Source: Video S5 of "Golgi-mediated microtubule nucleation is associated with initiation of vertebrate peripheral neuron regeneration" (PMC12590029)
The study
The authors injure adult dorsal root ganglion (DRG) sensory neurons by dissecting the ganglia from rats and dissociating them into single cells, which cuts their axons. They then study the Golgi, microtubules and axon regrowth in culture.

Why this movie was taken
It is part of a drug test. The medium contains Gatastatin G2 (30 µM), an inhibitor of γ-tubulin function, applied from 23 h post-injury; other movies show cells in Brefeldin A or in DMSO as control. One neuron expresses GFP-GPI (green), which labels cell membranes. Single panel, widefield timelapse, 40x objective, deconvolved. The caption gives 24–40 h post-injury (the text says a 15-h period). Methods give a frame every 10 to 20 min; 49 frames would fit about 20 min. No scale bar is visible.

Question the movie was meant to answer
What does an injured neuron's shape and outgrowth do over these hours when γ-tubulin function is inhibited?

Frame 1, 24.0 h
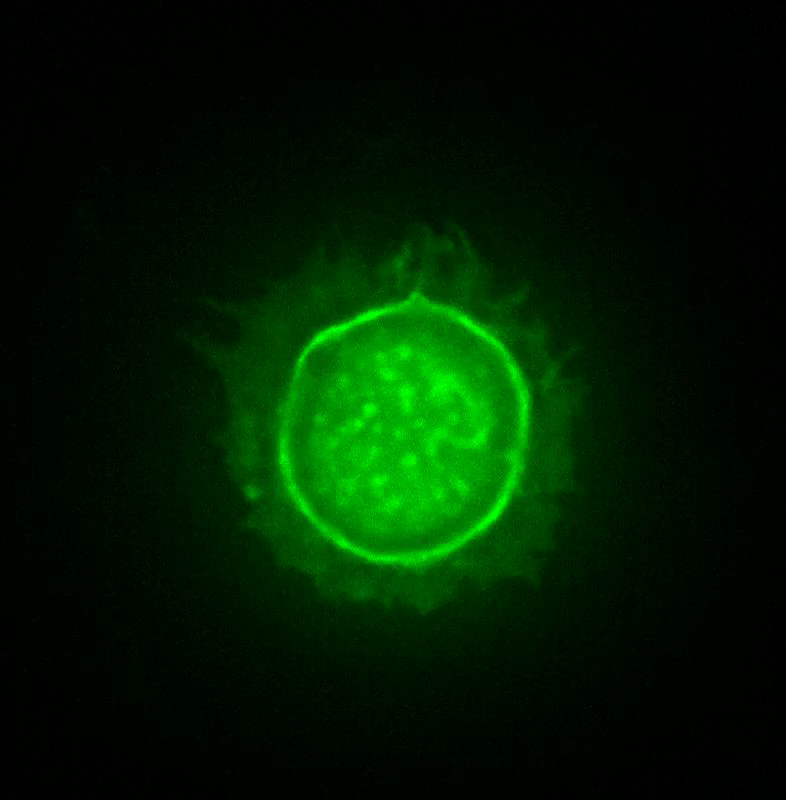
This is the cell body of an adult sensory neuron that lost its axon at dissociation and must now rebuild one from a rounded soma. Regrowth needs actin to push out the edge, microtubules to enter and stabilise a process, and secretory traffic to supply membrane. GFP-GPI follows that supply: it is made in the ER, passes through the Golgi and ends on the outer face of the plasma membrane, so it outlines the cell and also marks membranes in transit. γ-Tubulin seeds new microtubules, at centrosomes and, in fly neurons for example, also at somatic Golgi (PMC7394546). Gatastatin G2, present for about an hour, tests whether outgrowth needs that seeding.

At 24 h the neuron has attached and spread but has no axon. The soma's plasma membrane forms a smooth, strong outline, surrounded by a thin, ragged skirt of membrane with fine spikes, probably actin-based lamellipodia and filopodia. The skirt extends all around but already reaches roughly twice as far on one flank as on the opposite one, so spreading is biased although no process has formed; one small peak on the soma membrane could be a nascent process or just a membrane fold. Inside, scattered puncta and a curved ribbon are probably Golgi elements and endosomes, which this marker cannot separate. With so little time in drug, this is close to a starting state.

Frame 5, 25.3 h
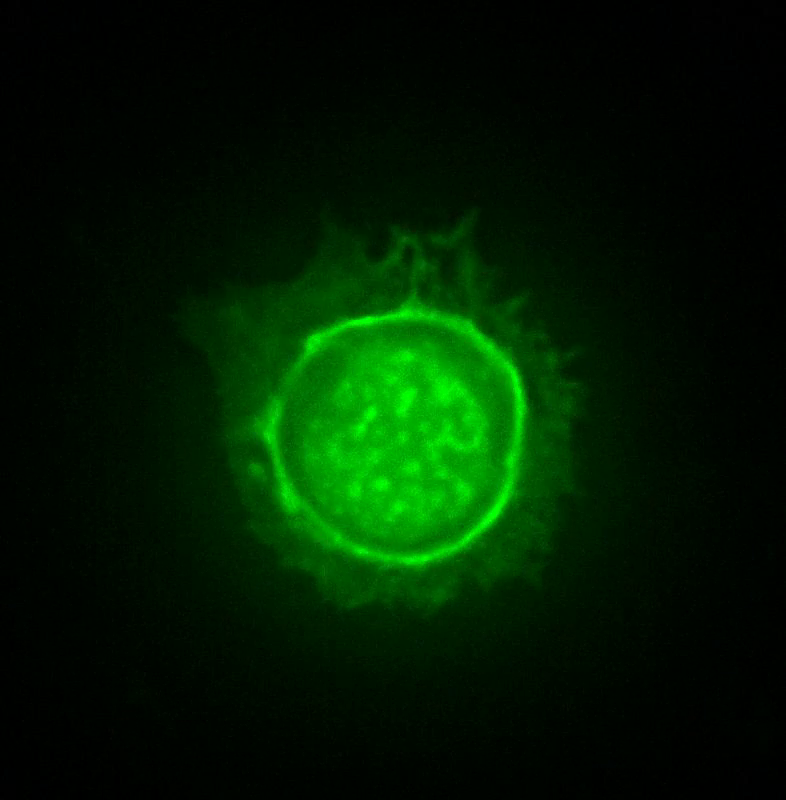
The neuron keeps remodelling its edge without committing to an axon. On one flank of the skirt, the space beside a pair of spikes fills in to form a broader sheet, probably by actin polymerising between filopodia. Next to it, the fine spikes become a coarser, branched mesh. The rest of the skirt only ruffles, so protrusion is slightly uneven but no process extends.

The small peak on the soma persists and now joins a thin strand running out into that mesh, so a simple membrane fold is less likely. The soma surface beside it has drawn in slightly, which suggests a tether under tension as much as a nascent neurite. Bumps on another flank change shape and place within 20 minutes, as transient ruffles or blebs would.

Inside, the ribbon and many larger puncta roughly hold their places for over an hour, which favours anchored Golgi elements over roaming endosomes. Actin-driven motility evidently continues in Gatastatin G2; whether the drug is holding back an axon cannot be judged yet.

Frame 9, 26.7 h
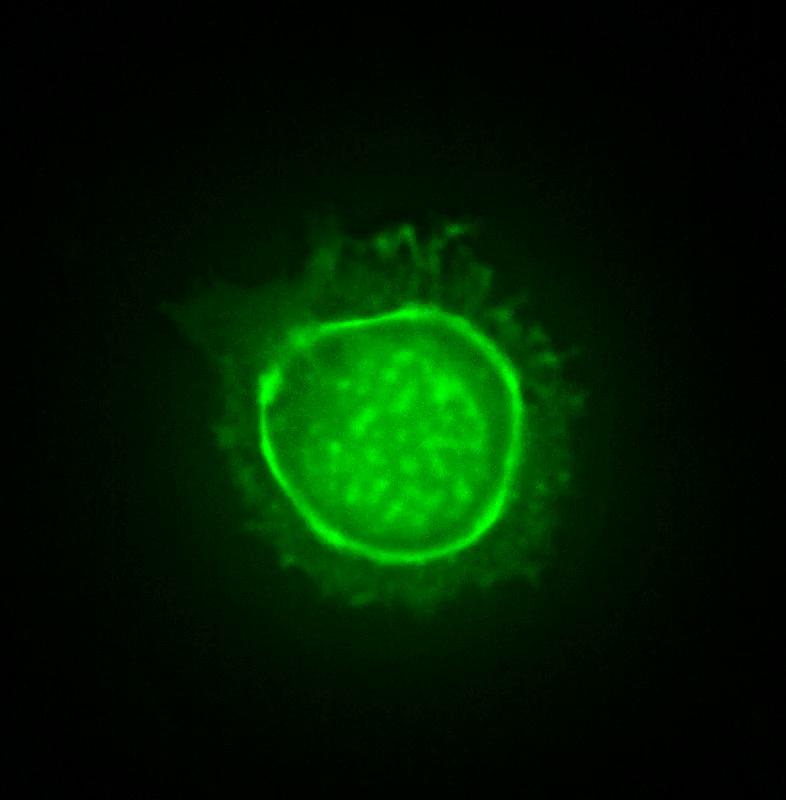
The soma is losing its round symmetry: it bulges toward the broadest sheet of the skirt. By 26.0 h a corner has formed there, and it then persists. Between two thickened shoulders the plasma membrane outline becomes faint and diffuse, probably because the soma wall now slopes into the sheet; in widefield, a sloping membrane looks weaker than a vertical one, so this need not mean GFP-GPI loss. Pulling by the adherent sheet or a locally weakened cortex could both produce such a bulge. It may be a first sign of polarity, but it has not narrowed into a neurite.

The bulge stays largely free of puncta, so the larger organelles have not visibly followed it. The ribbon's curve becomes less distinct, while most large puncta keep their arrangement. Bumps on the neighbouring flank smooth out, and the skirt beside them becomes patchier, with some thinning or withdrawal. The small peak has nearly flattened, and its strand has not thickened, which favours a tether over a nascent neurite.

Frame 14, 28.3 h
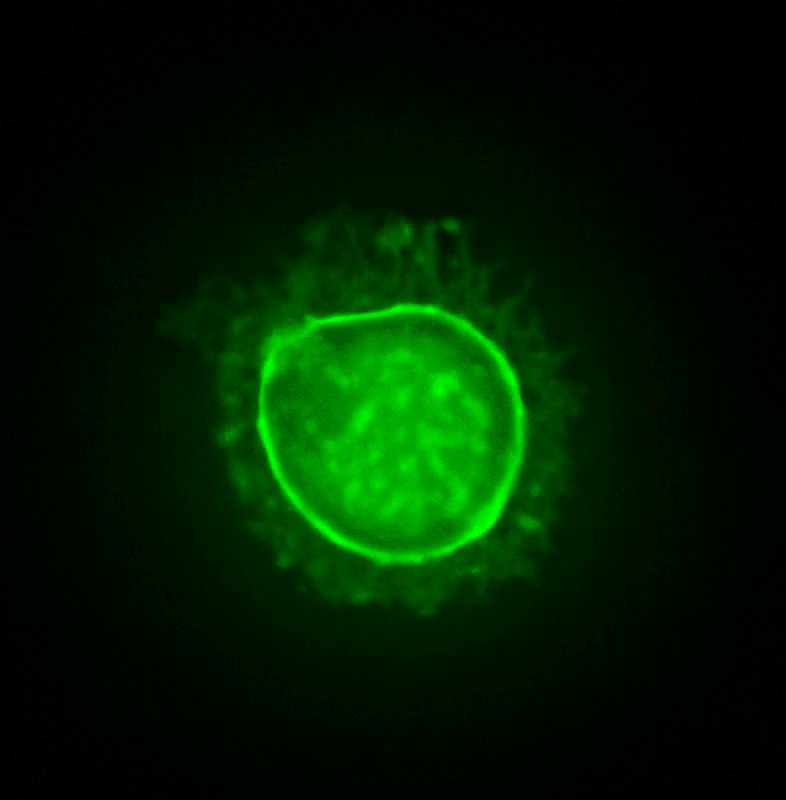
The soma bulge rounds out instead of drawing into a neurite. Over the first hour the diffuse gap between its two shoulders fills with GFP-GPI-labelled membrane. By 28.3 h the plasma membrane is a nearly continuous, though still broad and uneven, edge around a blunt corner that has pushed slightly further out. The wall there has probably steepened or folded as cytoplasm filled the corner; local membrane delivery is possible, but this marker alone cannot show it. The return of the outline supports the earlier view that its faintness came from membrane geometry.

Internal membrane does reach toward this site for a short time: a fine curved strand links one punctum to the edge of the gap, faint at 26.7–27.0 h, clear at 27.3 h and gone by 27.7 h. It is probably a membrane tubule drawn along an existing microtubule, but no cargo is seen to arrive. The larger puncta keep their arrangement and do not move into the bulge.

The adjoining skirt is reorganised. The broad, smooth sheet beside the bulge breaks up into a patchier mesh with bright spots and its limit hardly moves, while the neighbouring edge fills in between its spikes and creeps out by about 4% of the soma's width. Protrusion is therefore stronger beside the bulge than ahead of it, weakening the case that the bulge marks a chosen axon site.

More than five hours into Gatastatin G2, the edge remains motile but no axon has formed; without the control, that cannot be attributed to the drug.

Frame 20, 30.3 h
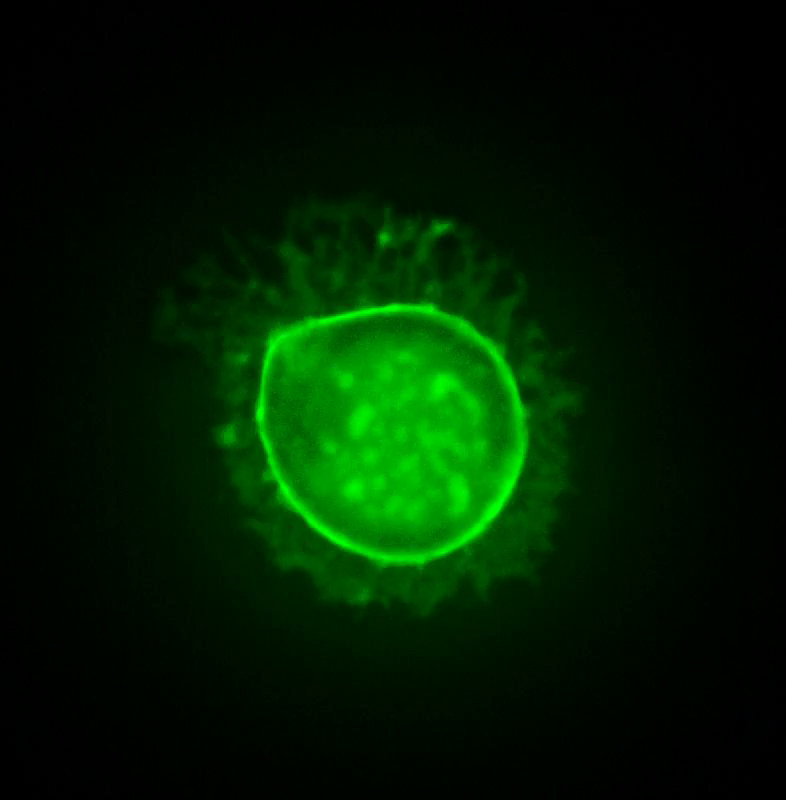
The soma bulge sharpens into a taut corner but still does not become a neurite. Its membrane is diffuse again at 29.0 h, then draws into an angle by 29.3–29.7 h and ends as a thin, continuous outline with nearly straight flanks. Cortical tension pulling against an adhesion at the corner would probably give this shape. The rounding I described at 28.3 h was therefore temporary.

The skirt beside the corner opens into a lacy mesh of radial ribs with gaps between them, while its outer limit moves out by about 6% of the soma's width, and ribs grow across the notch that separated two lobes of the skirt. This suggests that filopodia-like ribs keep extending while the sheet between them opens, rather than a general withdrawal. On the opposite side, the margin stays where it was; the skirt there loses its bright spots and becomes a more even sheet, and the thickened soma membrane thins, perhaps as a fold flattens.

Inside, the larger GFP-GPI elements keep their places but gradually look rounder and more distinct from about 29.3 h. Compaction or swelling of Golgi or endosomal membranes could explain this, as could a small focus change. None enters the corner.

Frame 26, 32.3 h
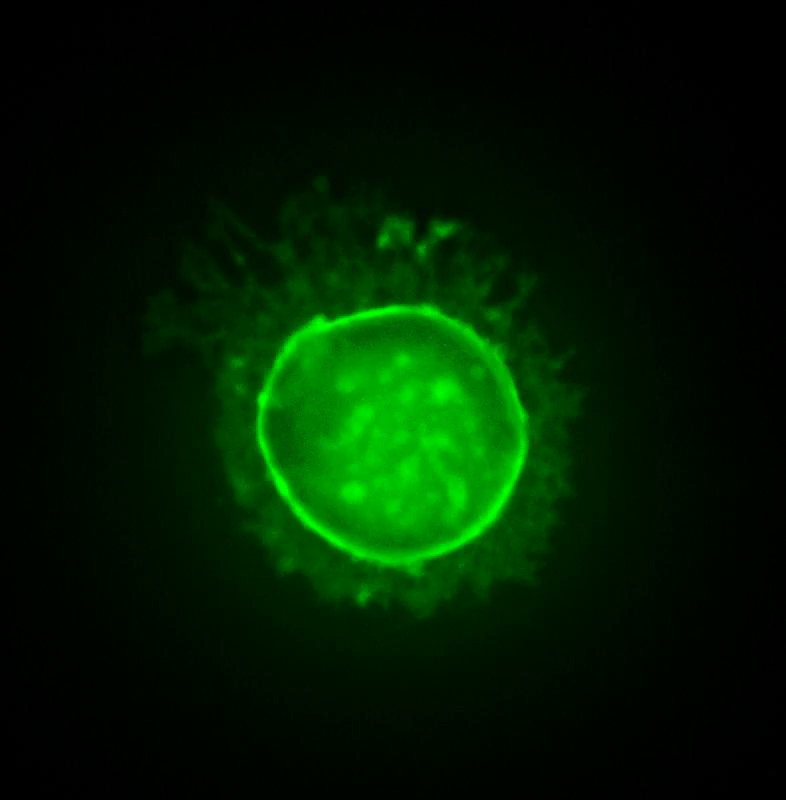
The neuron loses its taut soma corner and returns to a rounder shape, so this second attempt at asymmetry also fails to become a neurite. The corner blunts from 30.7 h, its membrane becomes thick and diffuse around 31.3 h, a weaker angle returns by 32.0 h, and a smooth arc with a small knob on one shoulder remains at 32.3 h. Release of a local adhesion, with cortical tension rounding the cell, would explain this; the knob may be a residual tether or fold.

The skirt beyond it advances slightly as its ribs lengthen, so the margin's protrusion is uncoupled from soma shape. Elsewhere on the margin, two small GFP-GPI-rich spots brighten and broaden into persistent patches, probably folded or ruffled membrane, though accumulated vesicles are possible.

The larger internal elements keep their places but look less distinct, and one lengthens into a streak, which weakens my suggestion of progressive compaction or swelling. More than nine hours into Gatastatin G2, there is still no axon.

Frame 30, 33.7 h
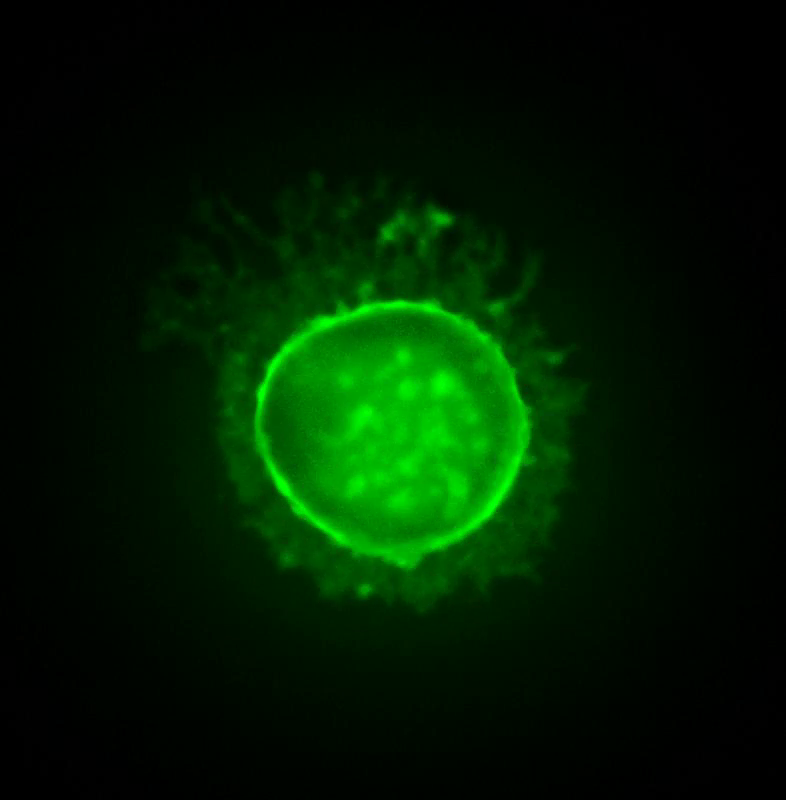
The neuron erases the last trace of its former corner, while a small new point forms on the far side of the soma. The residual knob flattens into a slightly thickened stretch of membrane by 33.3 h, and the haze inside that corner clears. This fits a fold or sloping wall being drawn back into a steeper, rounder surface. On the far side, a faint nub becomes a small triangular peak from 33.3 h. Local pulling by the adherent skirt could produce it; a nascent neurite is possible, but the skirt beyond the peak has not advanced. Fine bumps also roughen the soma outline by 33.7 h, perhaps folds formed as the surface relaxes.

The two GFP-GPI-rich margin patches loosen into an irregular, connected mesh, which favours ruffled membrane over stable vesicle clusters. Inside, the streak shortens into a bent, lumpy element and one large spot dims, but the overall arrangement holds. After more than ten hours in Gatastatin G2, membrane remodelling continues without an axon.

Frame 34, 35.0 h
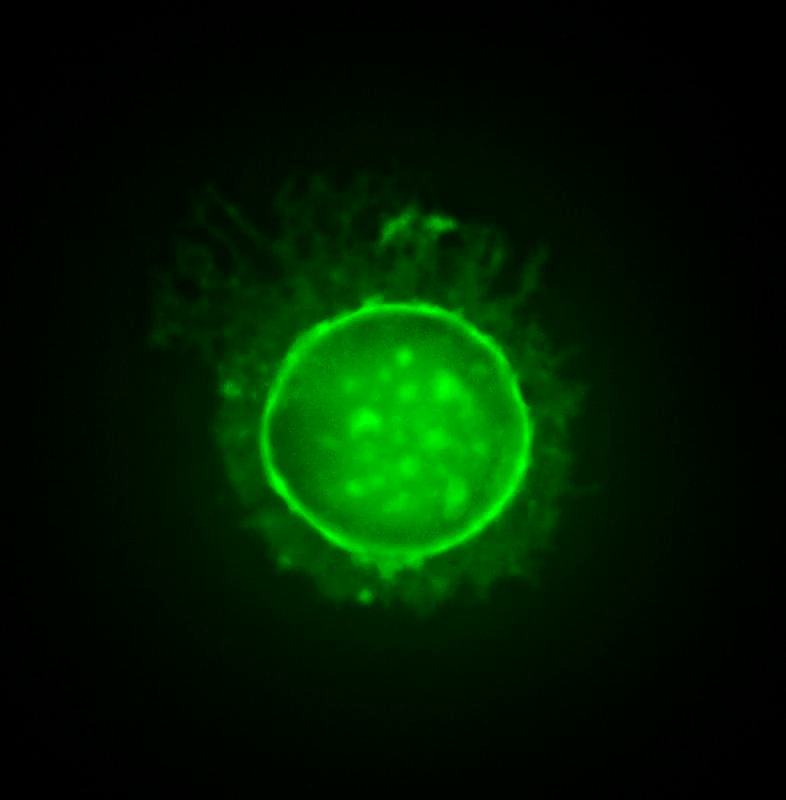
The neuron takes back the new point on the far side of the soma, so this too fails to become a neurite. The peak blunts by 34.0 h and spreads into a low, scalloped fringe by 34.3 h. At 35.0 h the soma membrane runs as a smooth arc, with a small pointed tuft of GFP-GPI-labelled membrane just outside it on the skirt. A ruffle or attachment left behind as the cortex rounds would probably look like this; the skirt beyond has not extended. The fine bumps on the soma also smooth out in places, which suits shallow, reversible folds, and one flank flattens slightly.

At the margin, the connected mesh gathers into two short streaks by 35.0 h, and a new bright spot appears on another flank from 34.7 h. Ruffling thus continues while the ribbed side of the skirt creeps out slowly, by about 2–3% of the soma's width, and the opposite side holds still. Inside, the bent element compacts into a cap-like body while its neighbours hold their places, consistent with anchored membranes changing shape. About twelve hours into Gatastatin G2, no axon has formed.

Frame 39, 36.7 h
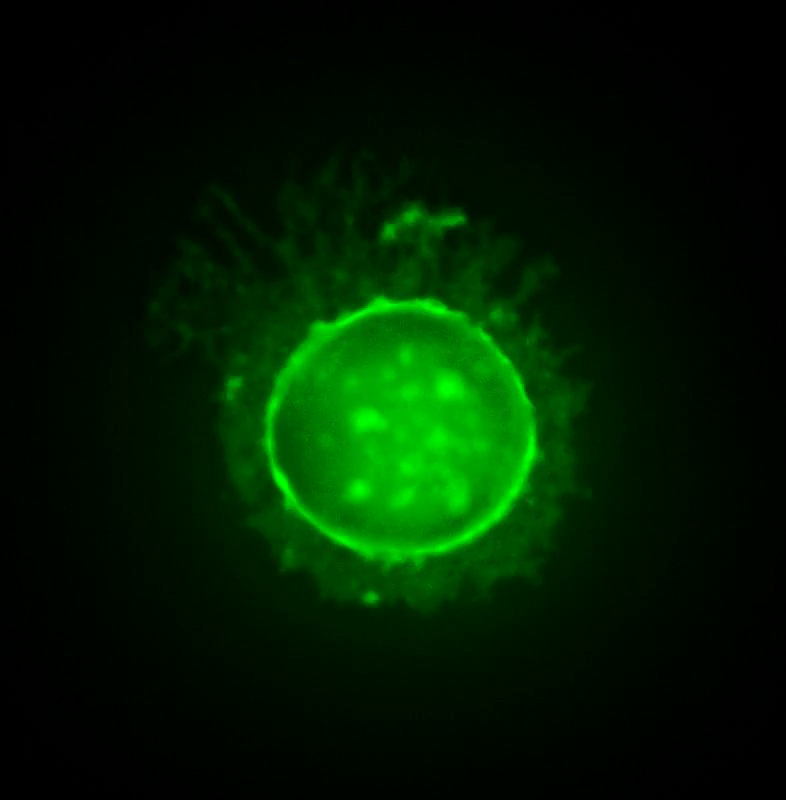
The neuron keeps its rounded form while the soma membrane buckles locally. On the side facing the widest skirt, a slight thickening becomes a stepped shoulder by 36.0–36.7 h, and low peaks beside it become more distinct. Local pulling by the adherent skirt or folding of slack membrane could produce these; none extends as a neurite. On the far side, the pointed tuft breaks into low scallops and largely disappears, which favours a ruffle or temporary attachment over a lasting protrusion.

At the margin, the two short streaks join into one irregular ridge by about 36.0 h, again suggesting folded membrane. Fine ribs beside and beyond it keep lengthening, so the edge there advances by about 3% of the soma's width.

Inside, one anchored element sends a fine tail toward the nearby soma membrane from 35.7 to 36.3 h, then loses it by 36.7 h. This is probably a transient membrane tubule, perhaps drawn along an existing microtubule, like the strand seen near 27.3 h but pointing to a different flank; delivery to the surface is not visible. Intracellular membranes thus remain dynamic in Gatastatin G2 while no axon forms.

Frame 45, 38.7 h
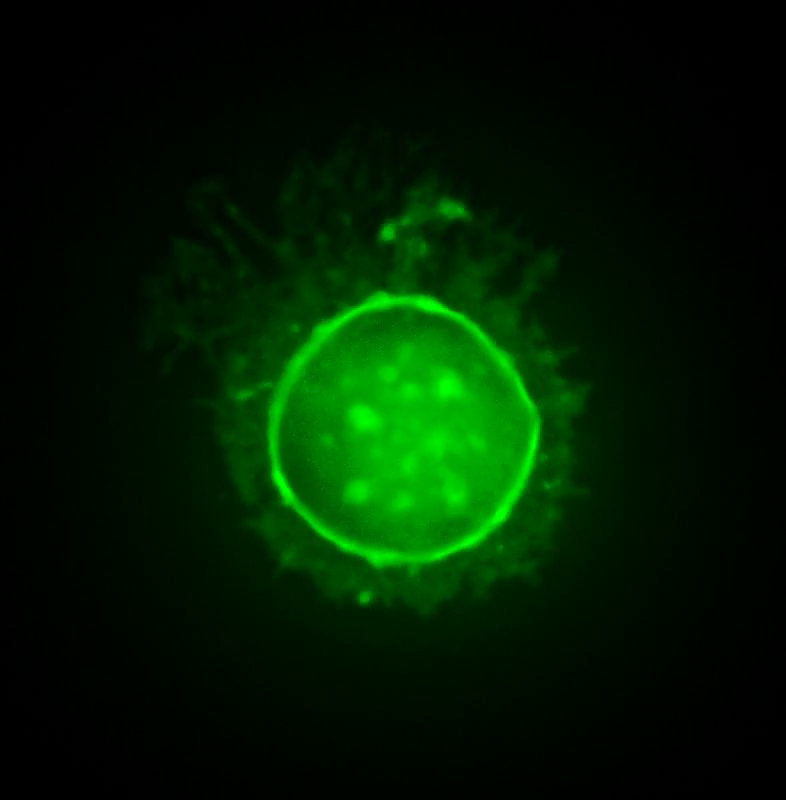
The neuron smooths its earlier buckles and then forms another soma corner, again without growing a neurite. The stepped shoulder facing the widest skirt flattens by 38.3 h, and the scallops on the far side shrink, supporting shallow, reversible folds. From 38.3 h a flank bordered by narrow skirt straightens, meeting its neighbour at a blunt angle by 38.7 h. Cortical tension against a local attachment probably shapes it, as at the first corner. The skirt beyond it has not advanced, and no large internal element has moved there, so it does not look like an axon site.

Protrusion continues elsewhere: around the GFP-GPI-rich ridge, fine ribs push the skirt out by about 5–7% of the soma's width in two hours, as a broad front rather than a single process. The ridge itself loosens into two clumps from about 38.0 h, and a bright patch on another flank gives way to a thin radial strand, perhaps a fold drawn out or a retraction fibre. Inside, the cap-like body becomes more compact while its neighbours stay anchored.

Nearly 16 hours into Gatastatin G2, soma shape changes do not persist, while the skirt keeps spreading toward one side.

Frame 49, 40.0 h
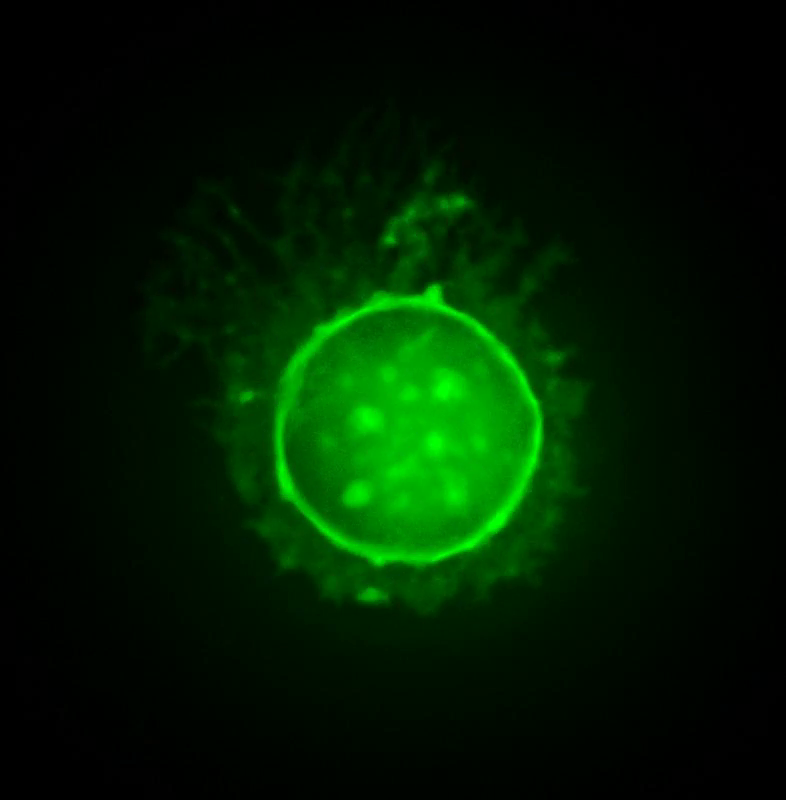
The neuron ends the movie without an axon, though its soma has begun one more small protrusion. On the side facing the GFP-GPI-rich mesh, a membrane thickening rises into a low peak by 39.0–39.3 h and a pointed nub by 39.7 h. From about 39.0 h a dim internal body lengthens toward this stretch of membrane; by 39.3 h it is a fine streak pointing at the future nub, and it persists to the end. This is probably a membrane tubule drawn along an existing microtubule, like the earlier tail but not yet withdrawn. Their alignment hints at a shared cytoskeletal track, but no connection or delivery is visible, and earlier nubs of this size were withdrawn.

The recent soma corner softens, and the opposite flank's outline broadens by 40.0 h, probably as its wall slopes or folds. The margin's two clumps spread into a branched mesh while nearby ribs lengthen, moving the edge out by a further 5–8% of the soma's width, so actin-driven protrusion probably continues.

After about 17 hours in Gatastatin G2, the neuron remains motile and the larger organelles keep their positions, but spreading has not turned into a sustained process. That fits a need for γ-tubulin-dependent microtubule seeding; one cell cannot establish it.

